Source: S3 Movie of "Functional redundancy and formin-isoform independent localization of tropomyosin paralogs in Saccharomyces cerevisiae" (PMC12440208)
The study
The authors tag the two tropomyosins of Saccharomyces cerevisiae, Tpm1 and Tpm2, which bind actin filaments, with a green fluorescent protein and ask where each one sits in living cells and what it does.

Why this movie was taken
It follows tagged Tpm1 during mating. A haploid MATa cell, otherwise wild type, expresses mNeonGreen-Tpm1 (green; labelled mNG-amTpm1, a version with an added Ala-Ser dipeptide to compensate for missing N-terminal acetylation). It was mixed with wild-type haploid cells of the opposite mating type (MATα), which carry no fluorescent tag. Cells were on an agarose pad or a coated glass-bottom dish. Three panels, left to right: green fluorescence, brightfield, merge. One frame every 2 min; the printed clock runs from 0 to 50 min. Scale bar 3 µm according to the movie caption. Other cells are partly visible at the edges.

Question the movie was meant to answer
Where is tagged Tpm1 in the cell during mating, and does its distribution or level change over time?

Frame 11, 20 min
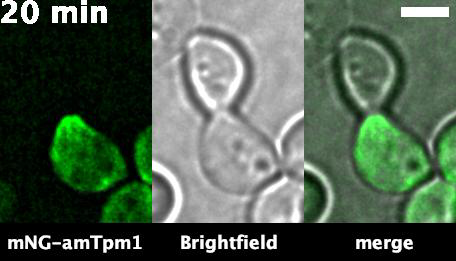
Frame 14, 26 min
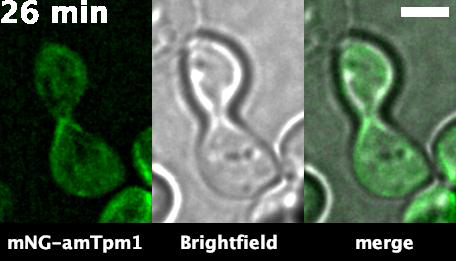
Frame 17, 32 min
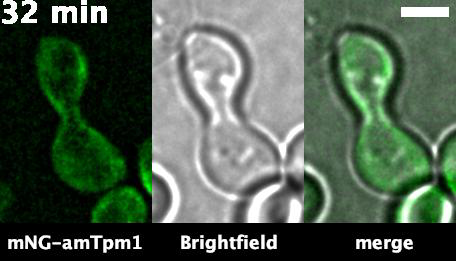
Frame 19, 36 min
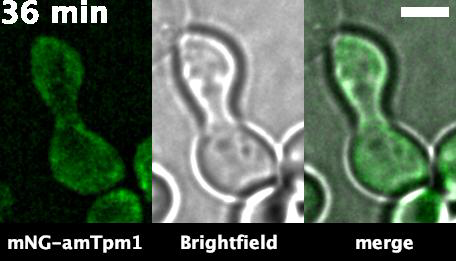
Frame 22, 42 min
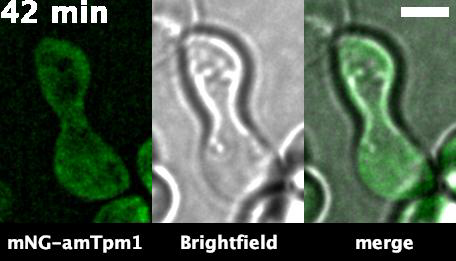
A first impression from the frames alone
Tpm1 appears on linear structures in the partner within about 2-4 min of entering it. Seen: the partner has no signal at 20 min and faint diffuse signal at 22 min. By 24 min a streak runs along the partner flank into the neck, and at 28 min streaks reach from the neck into the partner. Established: tropomyosin binds actin cables, and yeast cables turn over within about a minute. Inference: imported Tpm1 may exchange onto cables the partner already had, coat new filaments, or arrive on cables growing through the pore from a MATa-side formin. Heterotypic fusion is a natural pulse-chase for Tpm1 exchange. The bright partner edge in the merge is partly brightfield, so only the fluorescence panel supports this, and a streak could be cytoplasm squeezed beside a vacuole.

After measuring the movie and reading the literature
Tagged Tpm1 forms lines in partner after fusion
In one filmed pair of fusing yeast cells, glowing tropomyosin from one cell spread evenly into the unlabelled partner within about 4 minutes and then showed there, in some frames, as thin lines running from the junction, probably actin cables, although actin was not labelled.

Two limits come first. No actin marker or soluble fluorophore was imaged, so the lines cannot be proved to be cables; and a rim-plus-noise test meant to separate lines from an ordinary cell edge was also positive in the diffuse 22 min frame, so it proves nothing at 24 min.

When a MATa yeast cell carrying green tropomyosin fuses with an unlabelled partner, the green in the partner has come through the pore. In this one pair the partner is dark at 20 min, dim at 22 min (0.31 of the MATa level) and equal to the MATa half at 24 min, while the summed signal falls only about 5%. Much of the Tpm1 therefore behaves as a mobile pool.

The reported lines are there. At 24 min a thin line follows the left flank of the partner into the neck, up to about three times the opposite edge. Long bright runs occur at 24, 28 and 32 min (33, 24 and 48 px), but not at 26 or 30 min (11 px), where the runs are no longer than in the 22 min reference (15 px). Ridges exceed every smooth-cytoplasm surrogate in 8 of 10 frames from 24 to 42 min; 38 and 42 min do not, and 22 min is marginally positive on a related measure. One-sidedness, coming and going, and brightness above bulk cytosol argue against a squeezed cytoplasmic layer; focus change cannot be excluded.

Other pairs give mixed support. The Δbnr1 Tpm1 montage has lines from the neck into the partner, making 2 of 2 Tpm1 pairs. Tpm2 in S4 has weaker, rim-like flanks, and Δbnr1 Tpm2 a neck spot with a mostly diffuse partner. The claim is kept to Tpm1.

The best reading is that imported Tpm1 coats cables near the fusion neck (about 0.7; inferred from shape and likeness to bud-neck cables). Whether it exchanged onto old cables or coated new ones, and whose formin made them, is untested. Cables turn over in about a minute (established knowledge), so the first reader's "pulse-chase for exchange" is not supported at 2 min sampling.

The source paper measures only the pre-fusion focus, shows this pair without the 24 and 28 min frames, and says in its letter that cables are decorated in mating yeast. The nearest opened work shows tropomyosin on cables from the fission-yeast fusion focus; fast tropomyosin exchange is known in mammalian cells. What remains is the timing and the partner-side lines: real, but expected.

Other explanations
1. Cytoplasm squeezed beside a vacuole, or a cortical rim: about 0.22 for the strongest lines, more likely than cables for weak edges and much of Tpm2. For: dark interiors, both edges often brighter than the core, deconvolution sharpens rims, the rim test does not separate 22 from 24 min. Against: peaks of 122-172 with partner median near 48, above bulk cytosol; one-sided at 24 min and absent at 26 min.
2. Noise, compression: about 0.05 for 24, 28 and 32 min. Against: runs of 24-48 px against 15 px in the reference. For: a check suggests the noise model is too mild.
3. Cables grown through the pore from MATa-side formins: about 0.3 within the cable case. For: MATa left flank bright at 22 min, neck-partner line at 24 min. Partner formins or a shared neck focus fit equally; not separable.
4. Focus change causing the on/off pattern: cannot be excluded without z data.

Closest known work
Nearest opened: PMC9592052 (passages): mNG-Cdc8 in mating fission yeast labels the fusion focus and cables emanating from it, and the focus is lost on fusion. Same: tropomyosin on cables at a mating focus. Different: species; no import into an unlabelled partner in the passages read.
PMC12440208 (source, opened): same images; cable decoration in mating yeast stated in the letter; post-fusion partner lines neither described nor measured.
PMC5158027 (opened, passages): Tpm3.1 exchanges on filaments largely independently of actin dynamics, slow half-times tens of seconds; mammalian.
PMC2572843 (opened, passages): cofilin promotes turnover of Tpm1-bound filaments in yeast.
PMC6829654 (abstract opening only).
Seven searches found no paper on tropomyosin import into a budding-yeast partner. Left as new: the timing (under about 4 min) and the partner-side lines, in one measured Tpm1 pair.

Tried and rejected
- p99/median contrast: does not separate the diffuse 22 min frame from streaked ones (2.36 vs 2.45; 2.75 vs 2.41).
- Rim-plus-noise surrogate: positive in the 22 min negative control as well as all later partner frames, and in all 5 MATa-half frames tested, so it lacks specificity. For Tpm2 the 24 min diffuse frame is positive with the S4 noise level and mostly negative with the S3 level; later frames are positive with both, except that 34 min is weak (6 px).
- First Tpm2 flank run failed on segmentation; replaced by checks.
- Pair totals from 32 min include neighbouring cells; not used.
- Repeated frames in the main movie: none (minimum difference 8.1).
- Exchange versus new filaments: not testable at 2 min without an actin marker.

